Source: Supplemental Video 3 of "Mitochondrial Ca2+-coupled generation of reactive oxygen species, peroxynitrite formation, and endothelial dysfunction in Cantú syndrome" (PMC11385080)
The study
Cantú syndrome is caused by gain-of-function mutations in ATP-sensitive potassium (KATP) channels. The authors study endothelial function in small mesenteric arteries from mice carrying such mutations.

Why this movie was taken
To record endothelial calcium in a third-order mesenteric artery from a Cdh5-GCaMP8 x Kir6.1wt/VM mouse, cut open and pinned flat (en face). The calcium sensor GCaMP8 is expressed only in endothelium and brightens when calcium rises. The two panels appear to show the same field: grayscale left, pseudocolour right (blue background; no colour scale given). Printed labels name the solution, beginning with 0 mM calcium. The described protocol is about 50 s baseline, then 150 s each of carbachol (CCh, muscarinic agonist, 10 µM; bath calcium 2 mM), added pinacidil (Pin, KATP opener, 10 µM), and added glibenclamide (Glib, KATP blocker, 10 µM). Acquired at 2 frames/s, 60x objective; printed clock 00:00 to 08:19 (min:s). Scale bar 10 µm.

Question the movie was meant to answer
What calcium activity occurs in the endothelium of this mutant artery under each solution, where, and does it differ between solutions?

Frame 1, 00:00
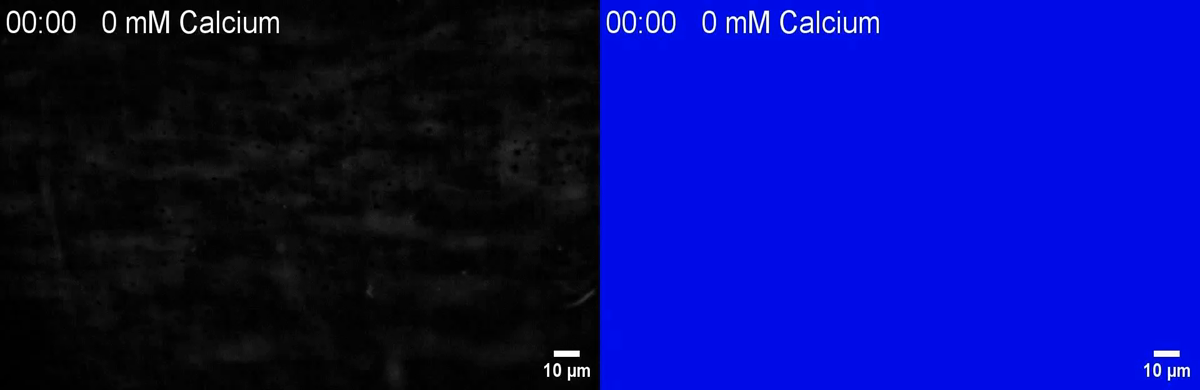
The endothelium here is a single sheet of flat cells lining a small resistance artery, opened so the luminal face is exposed. Its calcium normally controls vessel tone. Muscarinic receptors act through Gq and IP3 to release calcium from the ER, and entry across the plasma membrane sustains the rise. Calcium then drives nitric oxide synthesis and opens SK and IK potassium channels, whose hyperpolarization spreads to smooth muscle and relaxes it.

Endothelial cells largely lack voltage-gated calcium channels, so hyperpolarization by KATP channels could increase the driving force for calcium entry. The Kir6.1 VM mutation makes these channels overactive. Carbachol tests receptor-driven signalling, and pinacidil and glibenclamide then test whether opening or blocking KATP changes it. In other work, this mutation strongly reduces glibenclamide sensitivity, so block may be incomplete.

At this moment the endothelium is quiet. In nominally calcium-free solution there is little calcium to enter, and GCaMP8 gives only a faint glow in elongated streaks, probably cells aligned along the vessel axis, with no local flash and the pseudocolour map at its floor. Small dark spots are probably holes in the elastic lamina, where endothelial projections can contact muscle. One frame cannot exclude brief events or signals below the display threshold.

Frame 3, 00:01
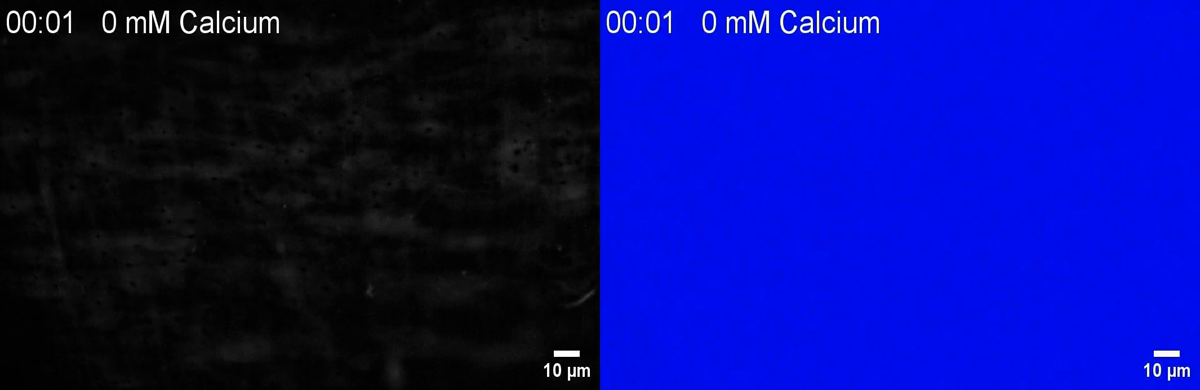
The endothelium stays at rest over this second. The same elongated streaks keep the same faint GCaMP8 glow, and no cell or spot near the laminal holes brightens, so neither a local release event nor a spreading wave is visible. With almost no calcium outside, even overactive KATP channels holding the membrane negative would have little inward calcium flux to drive. The ER could still release calcium through IP3 receptors, and in other mesenteric arteries such spontaneous events occur at the endothelial projections, but one second is too short to judge their rate here.

The pseudocolour panel changes from perfectly even to a fine mottle that follows no cell shape, which is probably noise rather than calcium. My earlier reading of that panel as independent evidence of quiet now looks weak: it may show change relative to a reference, possibly the first frame, which would make that frame blank whatever the resting calcium.

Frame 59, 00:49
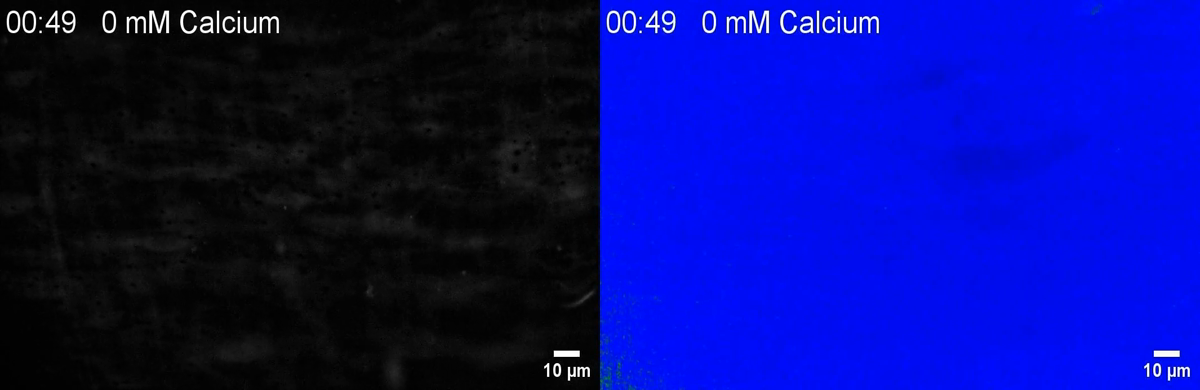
The endothelium stays quiet through the calcium-free baseline: the grayscale GCaMP8 streaks hardly change, and in the moments sampled no cell flashes and no wave passes between neighbours. Events lasting only a few seconds could have fallen between those moments.

What does develop is slow and one-directional. From about 17 s, a few elongated patches aligned with the cell streaks darken steadily in the pseudocolour panel. If darker means lower, those cells may be losing a little resting calcium, as plasma-membrane pumps export it and nothing outside replaces it. Bleaching or slight focus drift could look the same, and I cannot separate them.

Meanwhile, a fine speckle spreads from the dimmest corner without following any cell outline. It is probably noise magnified by division by a very weak starting signal, not calcium release, which supports the view that this panel shows change relative to a reference. Overactive KATP channels alone therefore produce no obvious calcium activity here without external calcium.

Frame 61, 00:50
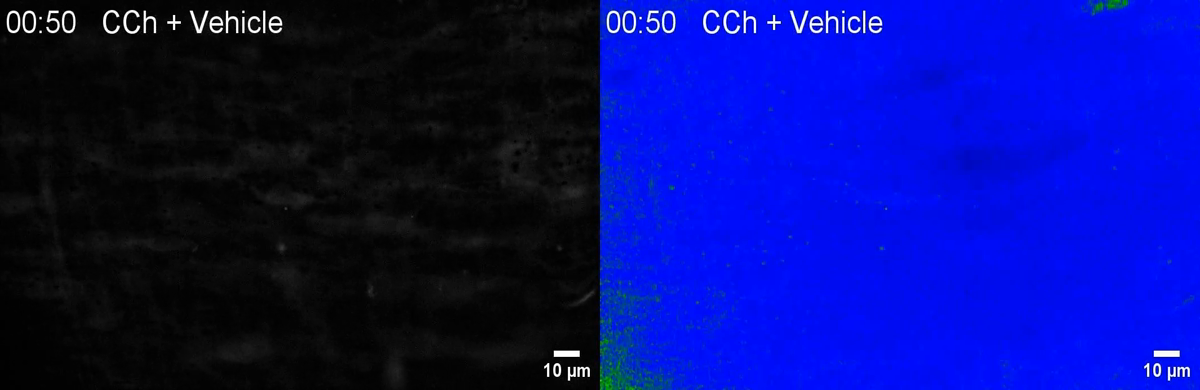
The endothelium has not visibly answered carbachol yet. The label now names the agonist, with 2 mM bath calcium in the protocol, but no cell brightens as a whole and no local GCaMP8 flash stands out. Receptor occupancy, IP3 build-up and ER release usually need seconds or more, so silence here says nothing about whether this mutant endothelium can respond.

What changes comes as one abrupt step with the label: many laminal holes fade while a central cell edge and a few specks look crisper, so the focal plane probably shifted slightly, perhaps during solution exchange or at a join between recordings. If there is a join, the true time since carbachol arrived is unknown. The pseudocolour speckle spreads at the same step, mostly in the dimmest areas and without cell outlines, as expected from a small offset over a weak reference. A compact patch at one edge of the field also rises, but one frame cannot show it is calcium. The darkened patches persist, so resting calcium there has not visibly recovered.

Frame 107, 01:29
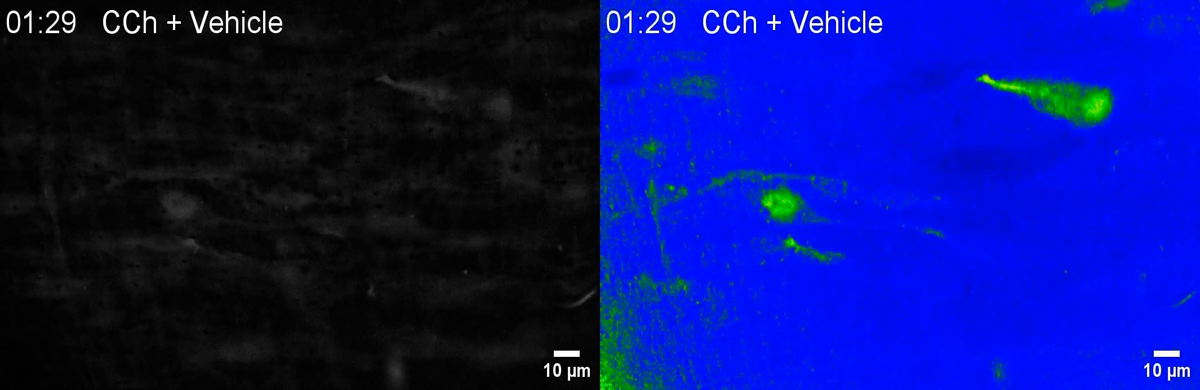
The endothelium now begins to answer carbachol, about 30 s after the label appeared, and a few cells respond first. It stays quiet until about 01:18. At 01:19 GCaMP8 brightens at the narrow tip of one tapered cell, and for the next 9 s the signal only creeps some 20 µm along that tip. Meanwhile a rounded area about 13 µm wide, probably around a nucleus, lights from 01:26 together with several thin cell margins, so this is the first broad response. Between 01:28 and 01:29 the tapered cell then fills to its broad end, about 50 µm from the tip.

Muscarinic IP3 production probably triggered ER release at a sensitive site, and once local release passed a threshold, calcium-induced release through IP3 receptors carried it along the cell. The last 30 µm is covered within one frame, at least 35 µm/s, close to the 43 µm/s measured for muscarinic waves in rat carotid endothelium [PMC4836367]. Entry from the restored bath calcium could contribute. The active sites are scattered and most cells stay dark, which suggests separate ignitions rather than one intercellular wave. In that artery, too, endothelial cells differ widely in muscarinic sensitivity.

The edge patch I flagged has not changed since 00:50, so it was probably an offset rather than calcium. Nothing here yet isolates a KATP effect.

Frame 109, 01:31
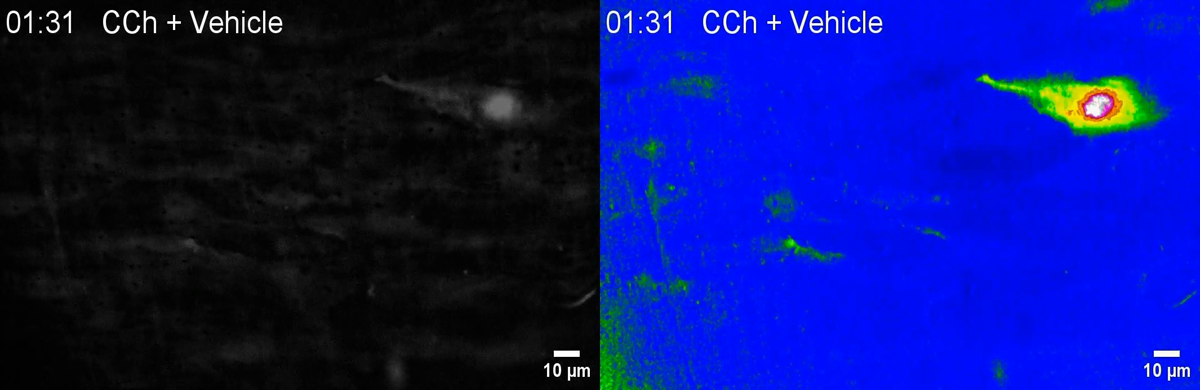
The tapered cell's calcium wave runs to completion while an earlier response ends. Within about a second GCaMP8 advances roughly 20 µm past its previous front into a second pointed end, so what I called the broad end at 01:29 was probably the wavefront near mid-cell. Signal then climbs steeply around the rounded centre, probably the nucleus, while the tip that lit first barely changes. This fits regenerative IP3-receptor release spreading through the ER; the high centre may reflect dense perinuclear ER, calcium entering the nucleus or simply a thicker cell.

The other active area is already recovering: its thin margin fades by 01:30, its rounded centre mostly by 01:31. Pumps are probably clearing calcium, and nuclear calcium typically falls later because it must leave through the cytosol. The short bright edge below has not changed, so it is probably a focus offset, not a response.

Neighbours stay dark, so the wave has not visibly crossed gap junctions, though electrical coupling would be invisible here.

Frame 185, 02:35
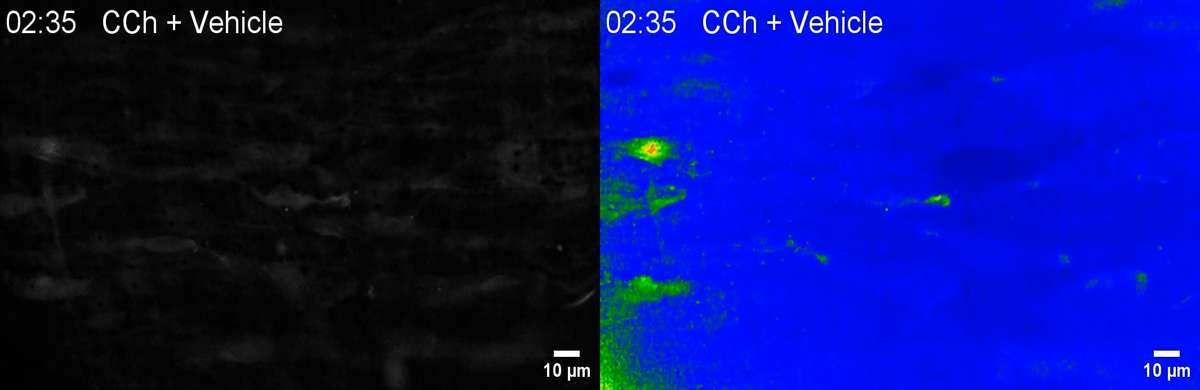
Carbachol is now driving brief calcium transients in individual endothelial cells, a few of them repeatedly. The tapered cell's body clears by about 01:36, so pumps remove most of the load within 5-7 s, yet its tip keeps glowing until about 01:49. That tip therefore holds its own prolonged local signal, perhaps continued release or entry, and is not simply the wave's starting flash.

A small spindle-shaped cell fires along its length at 01:46-01:50, leaving a nuclear glow at 01:51, and does so again, equally strongly, at 02:22-02:27. About 36 s thus allows full recovery, probably of IP3 receptors and ER stores, helped by bath calcium. A branched cell fires at 02:05-02:10. As it falls, another cell ignites at 02:09; its cytosol clears by about 02:19, but its centre stays raised through 02:35, perhaps nuclear calcium clearing slowly or renewed release.

A partial rise appears at the opposite edge at 02:24, and at 02:35 signal is confined to one central cell's tip. Quiet cells mostly separate these sites, favouring independent ignition, although the branched cell's nearest neighbour brightens slightly on the side facing it.

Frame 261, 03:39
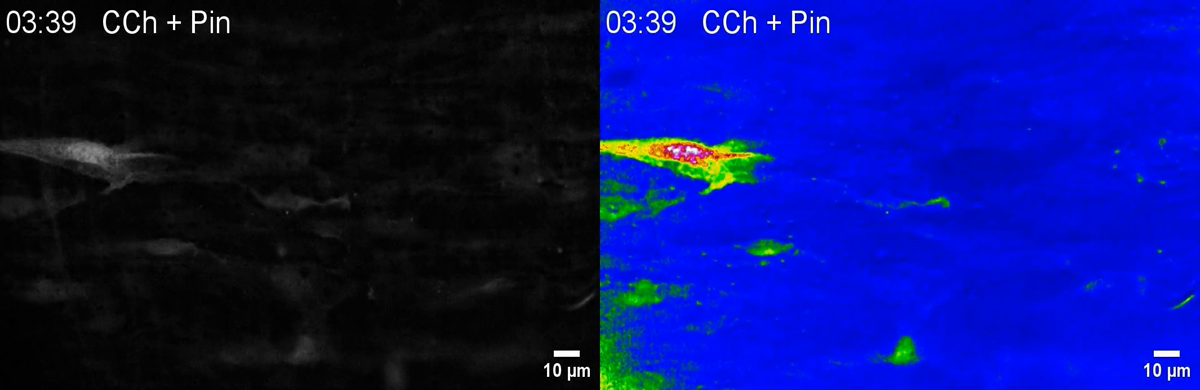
Carbachol keeps endothelial cells firing, and activity now also passes among neighbours. The cell with the raised centre flares at 02:48, a compact cell at 02:57-03:03, and at 03:08 two adjoining cells and the small spindle-shaped cell beside them rise within about a second. Another fills almost end to end with GCaMP8 signal at 03:16-03:21.

The largest event starts at 03:19. The raised-centre cell flares again, and over the next 6-7 s four neighbours light one after another across about 65 µm, then clear by about 03:30. That pace, near 10 µm/s, fits IP3 or calcium passing through gap junctions, or cells of similar sensitivity igniting in turn; in rat carotid endothelium, clusters of similarly sensitive cells pass waves to neighbours [PMC4836367].

The first of these cells rises while the label still reads carbachol plus vehicle, so by the printed label pinacidil did not start the spread. No step in the field marks the label change, so when the drug reached the cells is unclear. Two smaller responses follow, and at about 03:37 the spindle-shaped and raised-centre cells fire together.

The raised centre has lasted over a minute between flares, so slow nuclear clearance alone looks unlikely; repeated release or sustained entry fits better.

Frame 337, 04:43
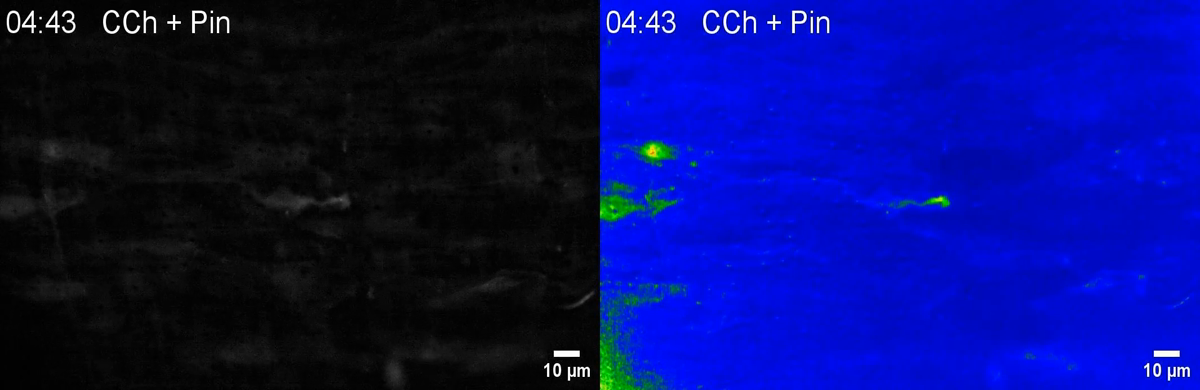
With carbachol and pinacidil both labelled, endothelial cells fire repeatedly, sometimes in adjoining pairs. After 03:39 the flare subsides to its raised centre and small patches pass through two nearby cells until about 03:50. The raised-centre cell flares again at 04:03 and 04:34, so its flares come 25-30 s apart.

A cell near the opposite margin fires at 04:11. The branched cell beyond it then fires at 04:16 and its broad neighbour, about 40 µm across, at 04:17-04:23. The side of the broad cell facing the branched one lights first, which fits IP3 or calcium crossing gap junctions between them, though independent ignition could give the same order.

At 04:32-04:34 three cells up to about 150 µm apart fire within 2-3 s: the small spindle-shaped cell, the tapered cell and the raised-centre cell. No front links them, so coincidence or a shared rise in IP3 is possible. The tapered cell starts around its nucleus this time and its tip stays dark, so that tip is not a fixed ignition site.

All are quiet again by 04:43. No sustained, field-wide calcium rise develops. If pinacidil hyperpolarizes these cells further, it may favour these responses, but carbachol alone already produced similar ones.

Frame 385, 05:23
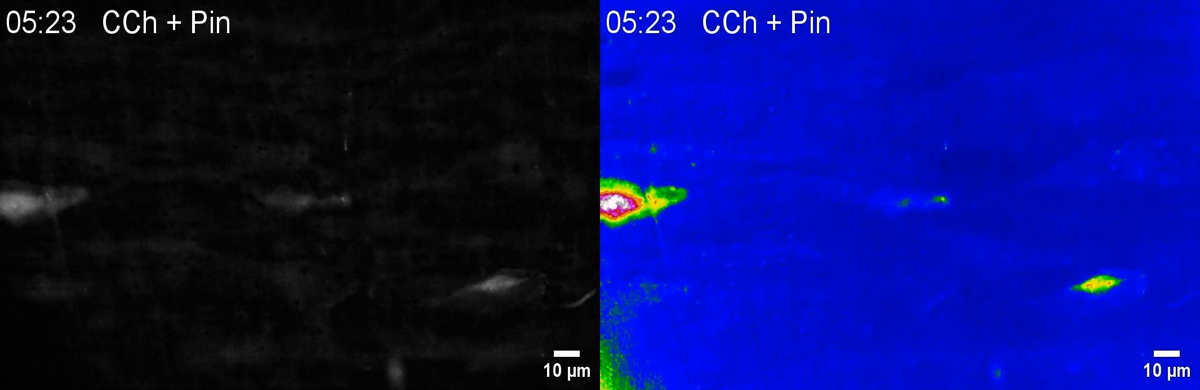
Endothelial cells keep firing under carbachol and pinacidil. The cell with the raised centre releases first: GCaMP8 signal grows out from the centre by 04:50, extends along about 40 µm, then retreats to the centre by about 05:00. Release probably starts in perinuclear ER and spreads by IP3 receptors, with the nuclear region clearing last. By 05:10 that centre has nearly vanished, so a fixed offset is unlikely. Including this one, its flares began near 02:09, 02:48, 03:19, 03:37, 04:03, 04:34 and 04:51, 17-39 s apart, so any refill-limited cycle is short and irregular.

Two adjoining cells then fire in succession: one from about 05:03, and its neighbour, about 40 µm away, some 2 s later. The order and pace fit gap-junctional spread, but one pair cannot exclude coincidence.

At 05:18 a cell cut off by the field edge and a compact one nearly 200 µm away rise in the same frame, the former to the top of the map. Cells between them stay dark, so a calcium wave did not carry it; coincidence or a common rise in IP3 is likelier. These transients cannot be credited to KATP opening; carbachol alone gave similar ones.

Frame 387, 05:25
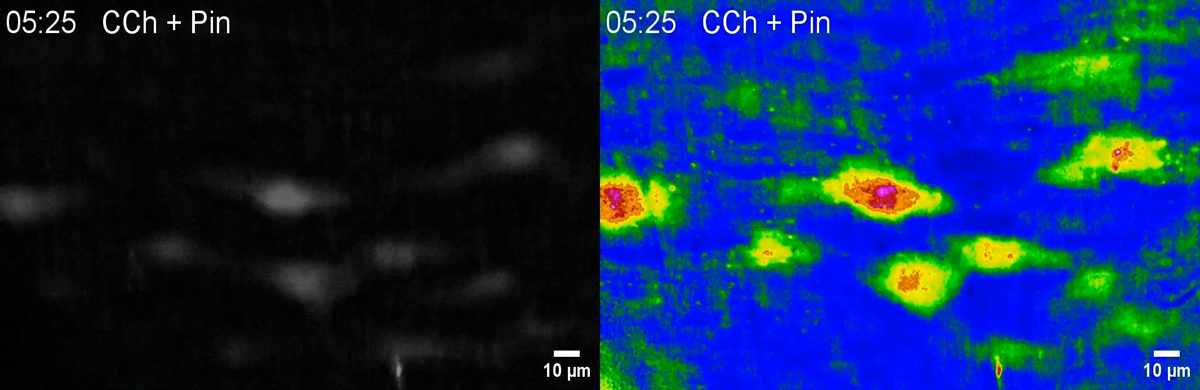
The endothelium now shows calcium raised in many cells at once, more widely than the group that lit in turn at 03:19-03:28, but its onset cannot be timed. The edge and compact cells, still raised at 05:23, are at rest in a single sharp view at 05:24; by 05:25 the focus is blurred and cells are bright. Even for cells already fading, this is fast beside the 4-7 s that single responses usually last, and the field then changes completely within one frame. The recording is therefore probably joined here, before any glibenclamide label, and the printed clock may not give the true interval or order across it.

By 05:25 the edge cell is bright again, about five others glow around their probable nuclei, and weaker cells lie between them. Laminal holes and cell margins blur at the same step. Defocus would spread light rather than make dark cells bright, so calcium has probably risen, though the blur inflates its apparent extent.

Flow, tissue movement or a solution change at the join could have recruited cells, or carbachol responses may have built up during missing time. Nothing links this to KATP opening or shows a wave crossing between cells.

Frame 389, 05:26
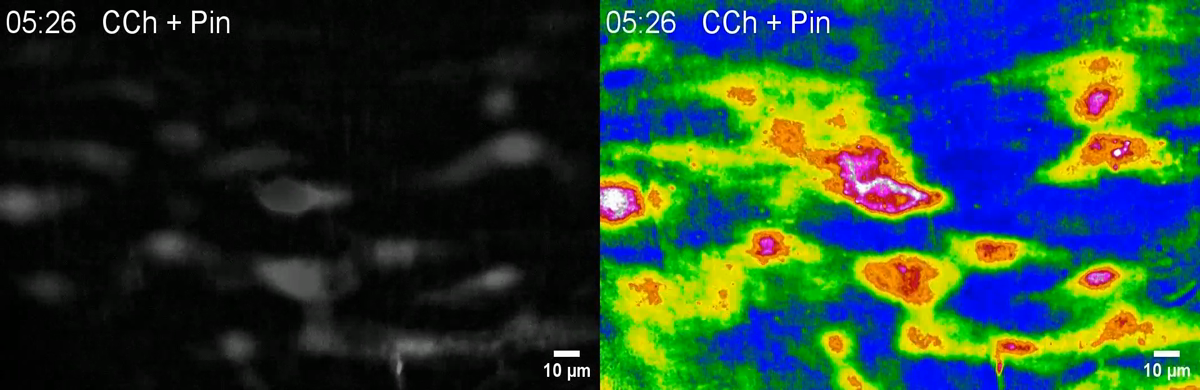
The endothelium is now in a rapid, near-collective calcium rise, and this time it can be watched happening. Within about a second the half-dozen cells glowing at 05:25 climb further, then a second set joins: small perinuclear spots first, followed by elongated cell bodies and a thin strip of cell along one edge. The fixed bright edge barely changes, so focus is steady and this is calcium rather than blur.

Scattered cells up to 200 µm apart rise together with no advancing front, too fast for a typical intercellular calcium wave. A shared trigger looks likelier, such as fresh agonist or flow acting on IP3-dependent release, with each cell's sensitivity setting its delay; some areas stay dark. The steep rise also argues against the slow build-up I allowed at 05:25: onset was probably near the join.

The central cell's signal flattens with a lower middle, probably detector saturation rather than low nuclear calcium. Pinacidil was already labelled, so KATP opening remains unproven.

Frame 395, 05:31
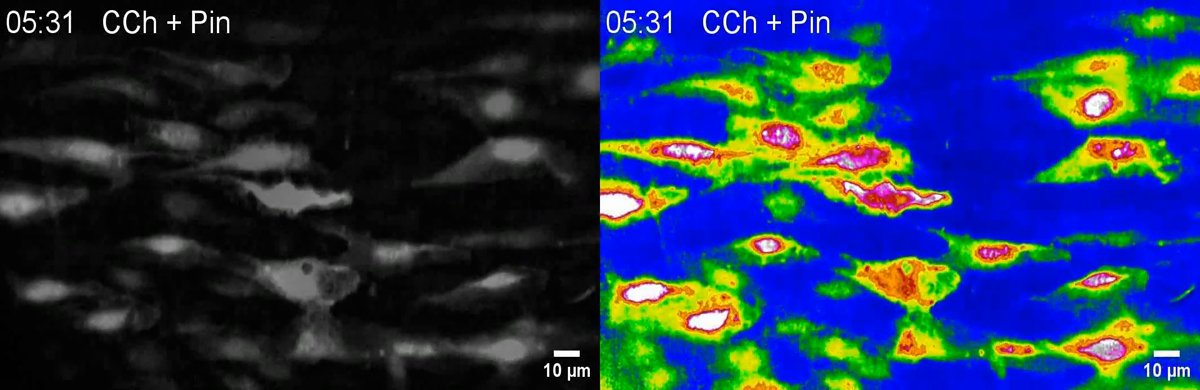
Recruitment of endothelial cells finishes by about 05:28-05:29, and the responders then hold their calcium high. The last group, an elongated cell, a neighbouring pair and a cell farther along the vessel, climbs from diffuse glow to the top of the map within a second or two. Few cells join afterwards and most perinuclear peaks persist to 05:31. The staggered ignitions still show no clear travelling front: the delay, up to 4-5 s after the join, does not clearly depend on a cell's distance from the first responders. This fits a shared trigger read out by cells of differing sensitivity. Continued IP3-driven release or calcium entry may sustain the rise, but a few seconds is no longer than earlier transients.

The haze clears and tapered cell margins sharpen as focus returns from about 05:29, exposing silent areas between responders; the response is widespread but not universal. Refocusing therefore adds to the brightening in these last seconds. The central cell's signal is a flat plateau, unlike the graded peaks of its neighbours, so it is probably saturated and its true calcium level and time course cannot be read. KATP opening remains unproven as the cause.

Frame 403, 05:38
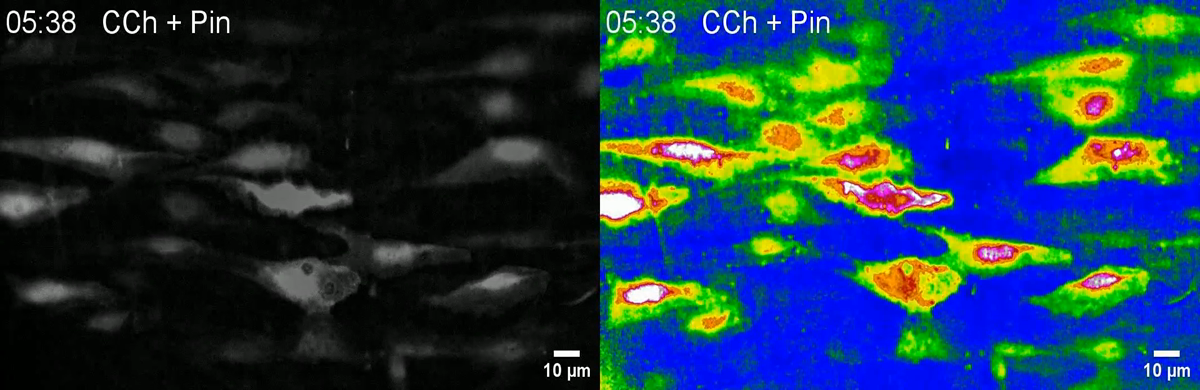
The shared response now splits cell by cell: some endothelial cells clear their calcium while others hold it. By 05:38 the small spindle-shaped cell and the cells along one edge of the field have lost more than half of their 05:31 GCaMP8 signal, a rounded perinuclear peak about a third, and the tapered cell about a quarter. The raised-centre cell, the cell cut off by the field edge, the compact cell and the branched cell with its broad neighbour stay within about 5% of their earlier levels. A slight field-wide drop near 05:35 and sharper margins suggest another small focus change, but one cell fades while a neighbour about 25 µm away holds, so much of the decline is probably real.

Pumps and ER reuptake probably win where IP3 has fallen or stores have emptied; continued release or store-operated entry may sustain the rest. Endothelial cells usually share voltage through gap junctions, so KATP hyperpolarization alone would not easily explain such different neighbours, though it could support entry in all of them. At 10 s or so, the held signals already outlast the earlier transients, which mostly fell to half within 4-7 s.

